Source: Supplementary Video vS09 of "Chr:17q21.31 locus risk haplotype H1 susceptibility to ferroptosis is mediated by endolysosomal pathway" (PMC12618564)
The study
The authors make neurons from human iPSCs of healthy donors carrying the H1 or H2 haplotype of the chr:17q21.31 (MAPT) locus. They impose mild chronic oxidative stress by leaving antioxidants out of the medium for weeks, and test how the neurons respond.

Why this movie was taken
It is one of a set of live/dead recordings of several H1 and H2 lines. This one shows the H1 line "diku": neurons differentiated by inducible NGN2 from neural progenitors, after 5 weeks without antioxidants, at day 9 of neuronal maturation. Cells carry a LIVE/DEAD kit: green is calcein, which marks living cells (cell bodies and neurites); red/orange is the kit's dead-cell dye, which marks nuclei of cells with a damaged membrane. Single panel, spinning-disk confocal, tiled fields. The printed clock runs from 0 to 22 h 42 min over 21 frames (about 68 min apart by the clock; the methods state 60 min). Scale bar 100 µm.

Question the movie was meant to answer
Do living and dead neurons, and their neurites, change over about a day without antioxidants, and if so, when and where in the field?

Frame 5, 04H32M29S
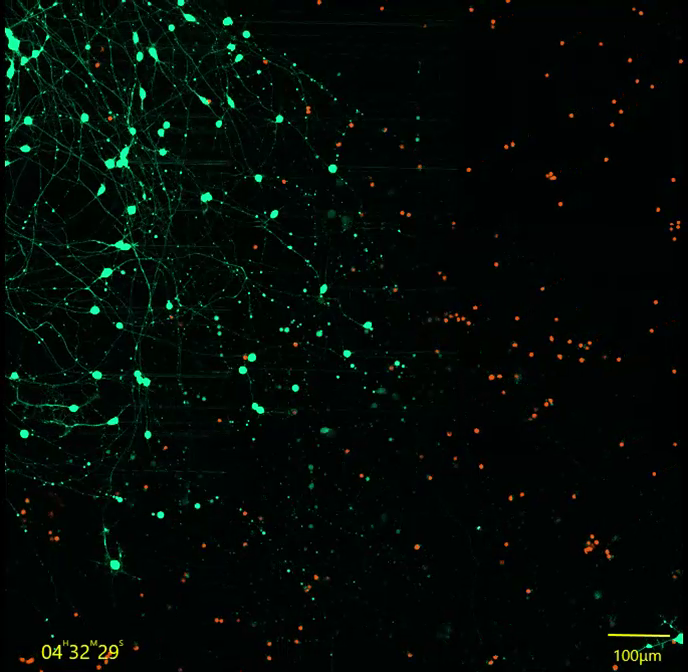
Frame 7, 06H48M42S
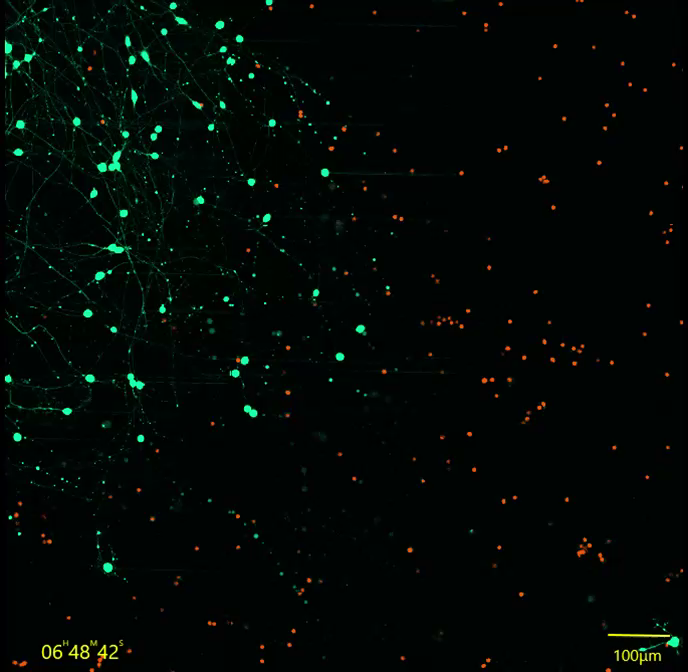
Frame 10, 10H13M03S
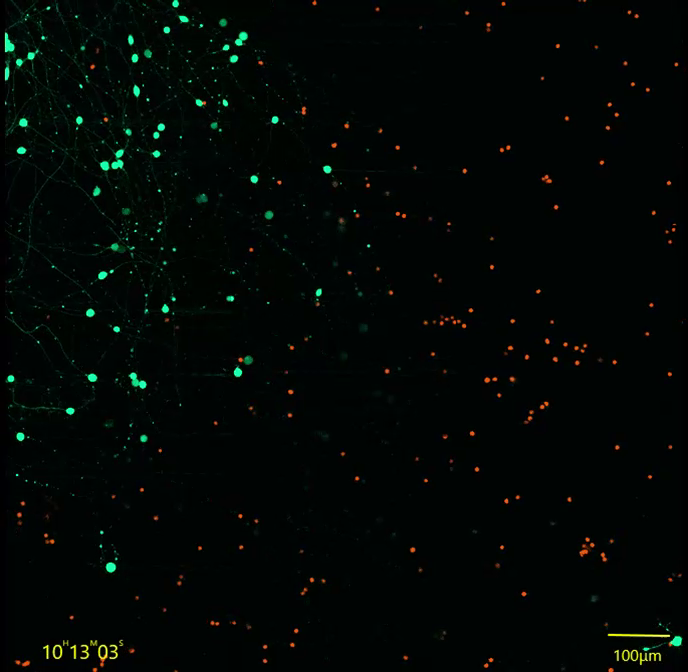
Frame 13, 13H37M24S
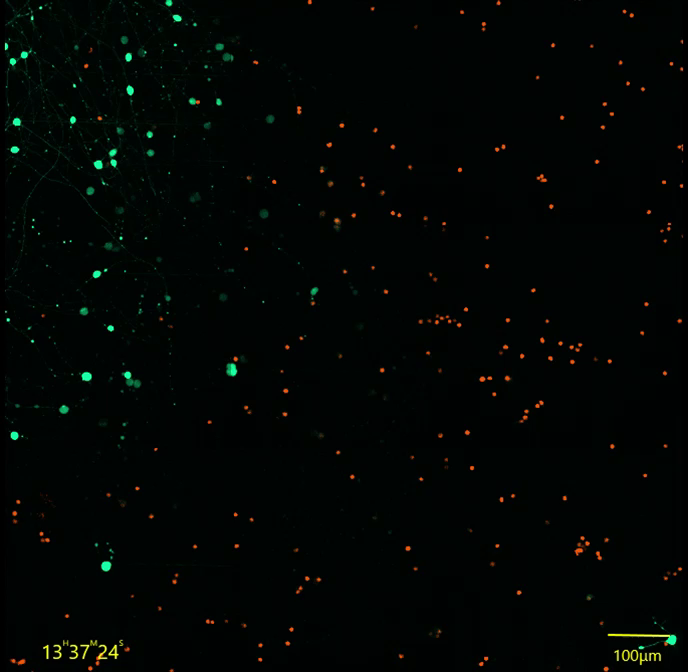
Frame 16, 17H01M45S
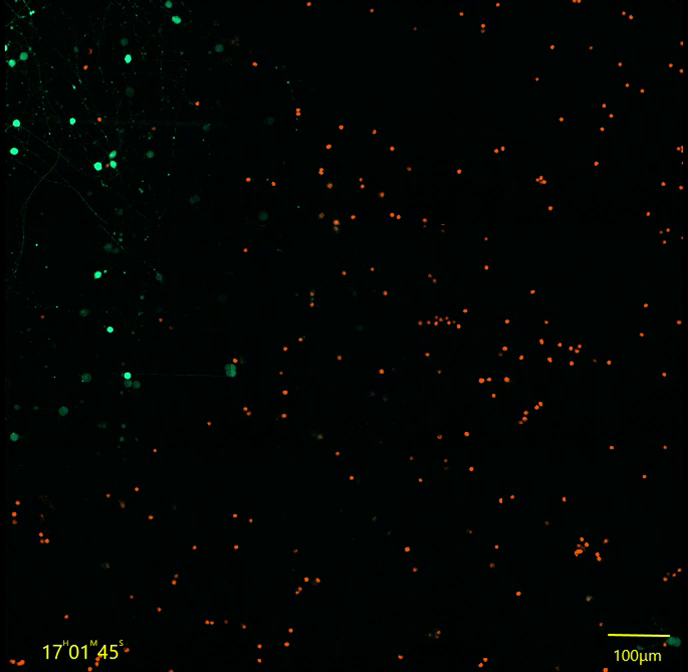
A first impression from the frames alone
Two kinetically distinct ways for a soma to lose calcein. Seen: some somata go from bright to absent within one ~68 min interval, and most of those sites later hold a stained nucleus. Others fade over one to several hours into smooth pale discs, and most of these remain unstained at the end. Known: abrupt loss with DNA staining fits membrane rupture; gradual loss can come from dye efflux, falling esterase activity, slow leak or bleaching. Inference: core and outer neurons may fail by different routes, or by the same route at different stages. If the pale discs still have closed membranes, a calcein-area readout would overcount death.

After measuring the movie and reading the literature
Stressed neurons fade slowly, and some suddenly burst
In stressed human neuron cultures some cell bodies lose their live-cell dye suddenly and others fade for hours, but at least 8 of 50 tracked cells in this movie did both, so the two look more like steps that can follow each other than two separate kinds of cell.

No control in these movies tests why calcein fades, and the only figure of this experiment in the source, Fig. S1, could not be displayed. What follows is about the order of events, not their cause.

The movie shows an H1 neuron culture losing calcein over a day. The reader saw cell bodies lose it either suddenly, with a stained nucleus later, or slowly without. Both are there, but they are not two clean sets of cells. Of 50 tracked cell bodies, 10 went from near-saturation to background in one interval, 25 faded without an abrupt loss, and 14 faded first and then lost the rest at once. Strips confirm 8 of the 10 and 8 of the 14. Cells 13, 29 and 44 are unstained pale discs that vanish, after which a red nucleus appears in the same place.

With at least five frames of follow-up, nuclei stained in 7 of 10 bright ruptures, 6 of 9 ruptures after fading and 3 of 21 fade-only cells. This answers the reader's own test: with follow-up matched, staining goes with abrupt loss, whatever the brightness before it. The result depends on the class rule; an earlier rule gave 10 of 21 against 5 of 20, not significant. Two-step curves occur in all three other live/dead movies opened. The staining difference repeats in vS10, is a trend in vS11, and is absent in vS12, where red is weak. A cruder red test ran the other way in vS11 and vS12, probably from green bleed-through.

The other proposed test, two populations of slopes, is mixed: two components in three movies, not in vS09. Bright ruptures lie farther out in vS09, but not significantly in vS10 or vS12.

I favour one sequence, about 60%: calcein falls for hours while the dead dye is kept out, and rupture may come early, late or not on film. Rupture per cell and hour is higher in faders in all four movies, as a prior stage would predict. Two routes, or bleaching and efflux overlaid on rupture, remain possible. Measured area rises only 2-11%, so dilution is not enough.

An unstained pale disc is not proof of life: published work places permeabilisation after metabolic death (PMC10657445). Staged ferroptosis with rounding before dye entry is known (PMC8167089), and the source reports rounder, swollen bodies before a wave of death. What is left is a slow neuronal case of a known kind.

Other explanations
1. Two separate death routes (about 15%). For: two-component step sizes in 3 of 4 movies; margin bias in vS09. Against: at least 8 clear cells fade and then rupture; stain rates alike.
2. Fading is mainly bleaching or ordinary efflux, overlaid on rupture (about 18% as the main cause; likely contributes). For: all movies dim; in vS12 a neurite-rich area fell from 37.5 to 12.7 in mean and 50 to 42 in median of lit pixels, part of which is neurite loss; no healthy dye control. Against: onset differs by hours among neighbours, decay about threefold, and faders round up and lose neurites. If true, pale discs are simply cells with little dye, and the sequence is coincidental.
3. Focus, stitching, tracking or dye detection (about 7%). For: smears, double images at stitches, some unstained ruptures (41, 49, 50 faint or none), 0.1 uM dye stated, ambiguous tracks. Against: late registration is stable and strips show other objects unchanged beside vanishing cells.
4. Dilution by swelling alone: area ratio bright to pale 1.10 (p=0.002), 1.02 (p=0.35), 1.11 (p=0.015), 1.05 (p=0.049) in vS09-vS12. Saturation limits this test, but it is too small for a tenfold loss. The reader did not claim swelling.

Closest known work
Nearest: PMC8167089 (passages opened). Ferroptosis in fibroblasts: calcium rise, rounding, then propidium entry in single cells, Fluo-4 lost at membrane disruption with kinetics varying by inducer and line. Same: ordered steps ending in dye entry. Differs: cell line, drug-triggered, no hours-long calcein fade. Left as new: only that in these stressed human neurons calcein can fade for hours before an abrupt loss and staining.
PMC10987646 (passages opened): model of swelling, small NINJ1 lesions, then full rupture in ferroptosis; macrophages and fibroblasts.
PMC6294780 (passages opened): pyroptosis; swelling before rupture, dyes enter by size.
PMC10657445 (passages opened): NINJ1 permeabilisation after metabolic death, including ferroptosis.
PMC11283900 (review, passages opened): ion flux, swelling, rupture; NINJ1 role disputed.
Searches for calcein loss without nuclear dye in neurons found no match; titles and abstracts only.

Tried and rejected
First class rule: ruptured vs fade-only staining not significant in any movie (vS09 p=0.20, vS10 0.13, vS11 0.17, vS12 1.0); it mixed nuclear bleed-through and older red neighbours. Revised rule was made after seeing this.
Final red local contrast: vS09 15/19 vs 6/21, p=0.002; vS09-vS11 pooled 27/39 vs 33/77, p=0.01; but vS11 alone 3/5 vs 17/22 and vS12 1/6 vs 5/7 go the other way, as bright green discs bleed into red at this threshold. Not relied on.
A rupture hazard independent of fading was dropped: it is higher in faders in all four movies. A check failed.

